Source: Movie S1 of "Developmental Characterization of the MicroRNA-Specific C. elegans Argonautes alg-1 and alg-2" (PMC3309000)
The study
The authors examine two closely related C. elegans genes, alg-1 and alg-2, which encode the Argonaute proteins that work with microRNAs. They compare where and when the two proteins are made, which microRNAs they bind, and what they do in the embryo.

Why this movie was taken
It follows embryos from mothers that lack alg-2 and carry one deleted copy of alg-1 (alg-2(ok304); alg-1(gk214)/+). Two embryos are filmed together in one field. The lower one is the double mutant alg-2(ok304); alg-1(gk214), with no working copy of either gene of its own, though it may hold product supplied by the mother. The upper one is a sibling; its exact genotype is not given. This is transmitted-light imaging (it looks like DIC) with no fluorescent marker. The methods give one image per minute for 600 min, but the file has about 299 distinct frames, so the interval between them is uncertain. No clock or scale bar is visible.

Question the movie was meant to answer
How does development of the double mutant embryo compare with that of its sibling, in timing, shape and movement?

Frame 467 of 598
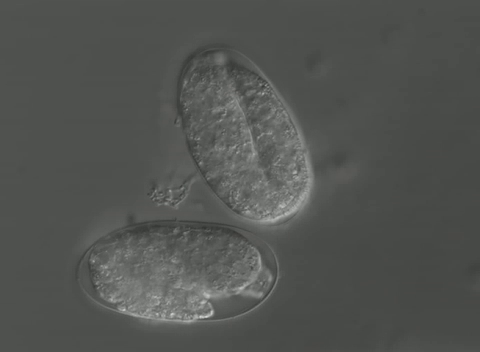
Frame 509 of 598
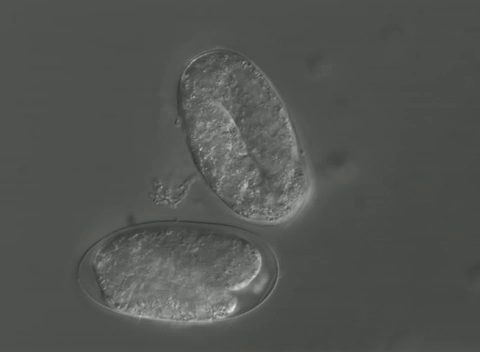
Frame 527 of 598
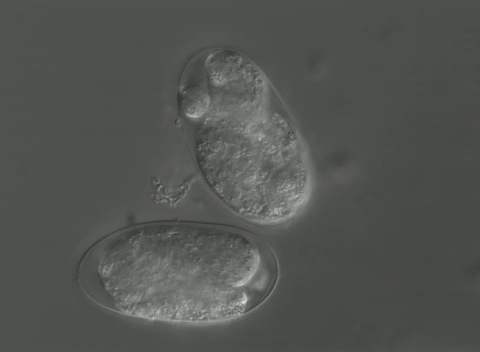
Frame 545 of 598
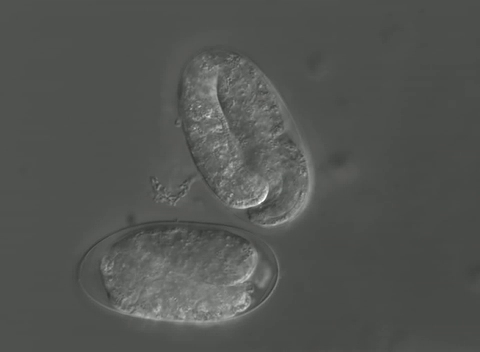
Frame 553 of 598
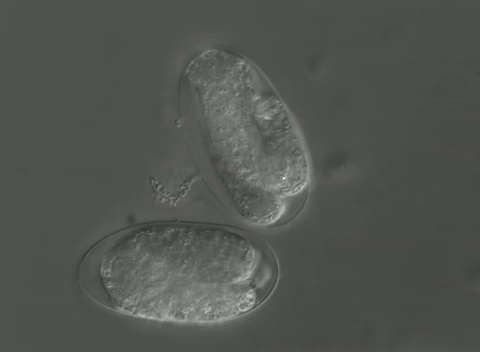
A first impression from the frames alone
Angular, granule-free sheet appears as the head withdraws, leaving a translucent body that lasts to the end. Seen: at 460-467 a smooth, tent-like outline with straight edges runs off the head lobe toward the shell. From 477 a blurred translucent body sits in the same space, and it is still there at 511, 528, 553 and 597. This corrects the notes, which describe the protrusion as receding by 509: it changes shape but something remains. Inference: the angular outline suggests a membrane or matrix under tension, possibly epidermis or sheath tethered to the inner shell and pulled off as the body shrank back. A freely rounded bleb would be expected to be spherical. Extruded cytoplasm or a cell from an incompletely enclosed epidermis is also possible.

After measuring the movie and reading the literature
Mutant's head tissue out of focus, not a sheet
In one mutant embryo, the angular "clear sheet" beside the head proves to be thick, granule-bearing tissue joined to the head, which looks smooth when it is out of focus; why it then stays blurred at the shell to the end is not settled.

As the one double mutant in this movie begins to shorten, around frames 450-460, the front of its head leaves an angular projection in the gap at the right end of the eggshell. The first reader saw a granule-free sheet, perhaps membrane or matrix under tension. The projection is real, and a pale blurred body stays there to frame 597.

It is not a granule-free sheet. In frames 457, 458, 461 and 465-467 the outline is crisp, holds granules and joins the granular head. A focus measure restricted to the outer part of the projection gives 6 of 11 frames sharp and 5 of 11 blurred over 457-467, while the body beside it stays sharp throughout. Artificially blurring the sharp frames reproduces the low values. Tissue is moving through a fixed focal plane, and the smooth look in the frames between is optical. My earlier texture measures did not separate these states and are withdrawn as evidence of focus.

What it is called, and what moves it, are inferences. Early cell arrangement and tail direction place the head at this end, and the authors report twitching. I therefore favour the head tip, or tissue continuous with it, shifted out of focus. The sibling shows comparable blurred patches in about 6 of 40 frames, by eye.

Some results go against that reading. The sibling's patches last at most two frames, whereas the mutant's body fails to return to focus in 70 of 70 frames from 490 to 559. It narrows into two bright spots from about 489, and it stays near the shell while the head lobe recedes. Sharp round bodies appear close by at about 535-565. Herniated head tissue or shed cells thus remain possible, and I have raised their probability. A tethered sheath is unlikely given the granules, although a fine thread could be missed. A z-stack, markers and further mutants are needed, and none is available.

Fig. 7, made from this movie, shows the blurred body at 525 and 600 min without comment. Fig. 8B, a different fixed mutant, has a squarish bulging outline at one edge that I cannot match to this event. Sheath-protein mutants bulge and then rupture; microRNA-family mutants with head-front defects show an inward pit. What this analysis adds is small: in one embryo, the supposed sheet is granular tissue joined to the head and seen partly out of focus.

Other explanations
(1) Head tissue or cells herniated or shed at the front. Probability 0.25. For: 0 of 70 frames refocused at 490-559, narrowing, round bodies nearby; the single junction-stained mutant in Fig. 8B has a squarish cell outline bulging from one edge, position along the body not identifiable by me. Against: broad granular continuity with the head at first; authors report grossly normal junctions and enclosure achieved with very few exceptions. It could also begin as explanation 1 and end as this one.
(2) Tensed apical sheath or membrane tethered to the shell. Probability 0.05. Against: granules inside in the sharp frames; no strand seen across the later gap. A transparent thread would be easy to miss at this resolution.
(3) Tail or side tissue crossing above or below. Probability 0.04. Against: continuous with the head lobe when sharp.
(4) Compression or repeated-frame artefact. Probability 0.01. Against: all frames differ and Fig. 7 shows the body independently.

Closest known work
Nearest: PMC3309000 (opened, source). Same embryo, body visible in Fig. 7 without comment. Left as new: only the frame-by-frame evidence that it is granular head-joined tissue going in and out of focus.
PMC5769628 (opened in passages): loss of sheath proteins NOAH-1/2 gives occasional bulges, elongation arrest and rupture; sheath double depletion detaches muscle and hemidesmosomes. Same: arrest with attachment defects. Differs: bulges lie over damaged sheath and rupture follows; none was evident here.
PMC4395870 (opened in passages): weak epidermal matrix lets the pharynx pull the head front inwards. Differs: inward pit, not projection.
PMC10339035 (opened in passages): mir-51-56 embryos show anterior ingression at about 1.5-2-fold. Same: microRNA loss and head front. Differs: direction and genotype.
PMC7758728 (opened in passages): embryos lacking miR-51 family activity fail during elongation; relevant to the arrest only.

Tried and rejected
Wide-polygon texture: caught the bright rim. Inner texture and tip-sharpness box: the first did not separate sharp from blurred frames, the second included the head edge; both replaced by the outer-part ratio with a blur control. That ratio misfires at 470 (low contrast), and is not used after 560, when other bodies enter. The 0.55 cut was set after seeing the frames, not blind. Frame duplication rejected. Searches for extruded anterior tissue or post-two-fold collapse gave no closer match.

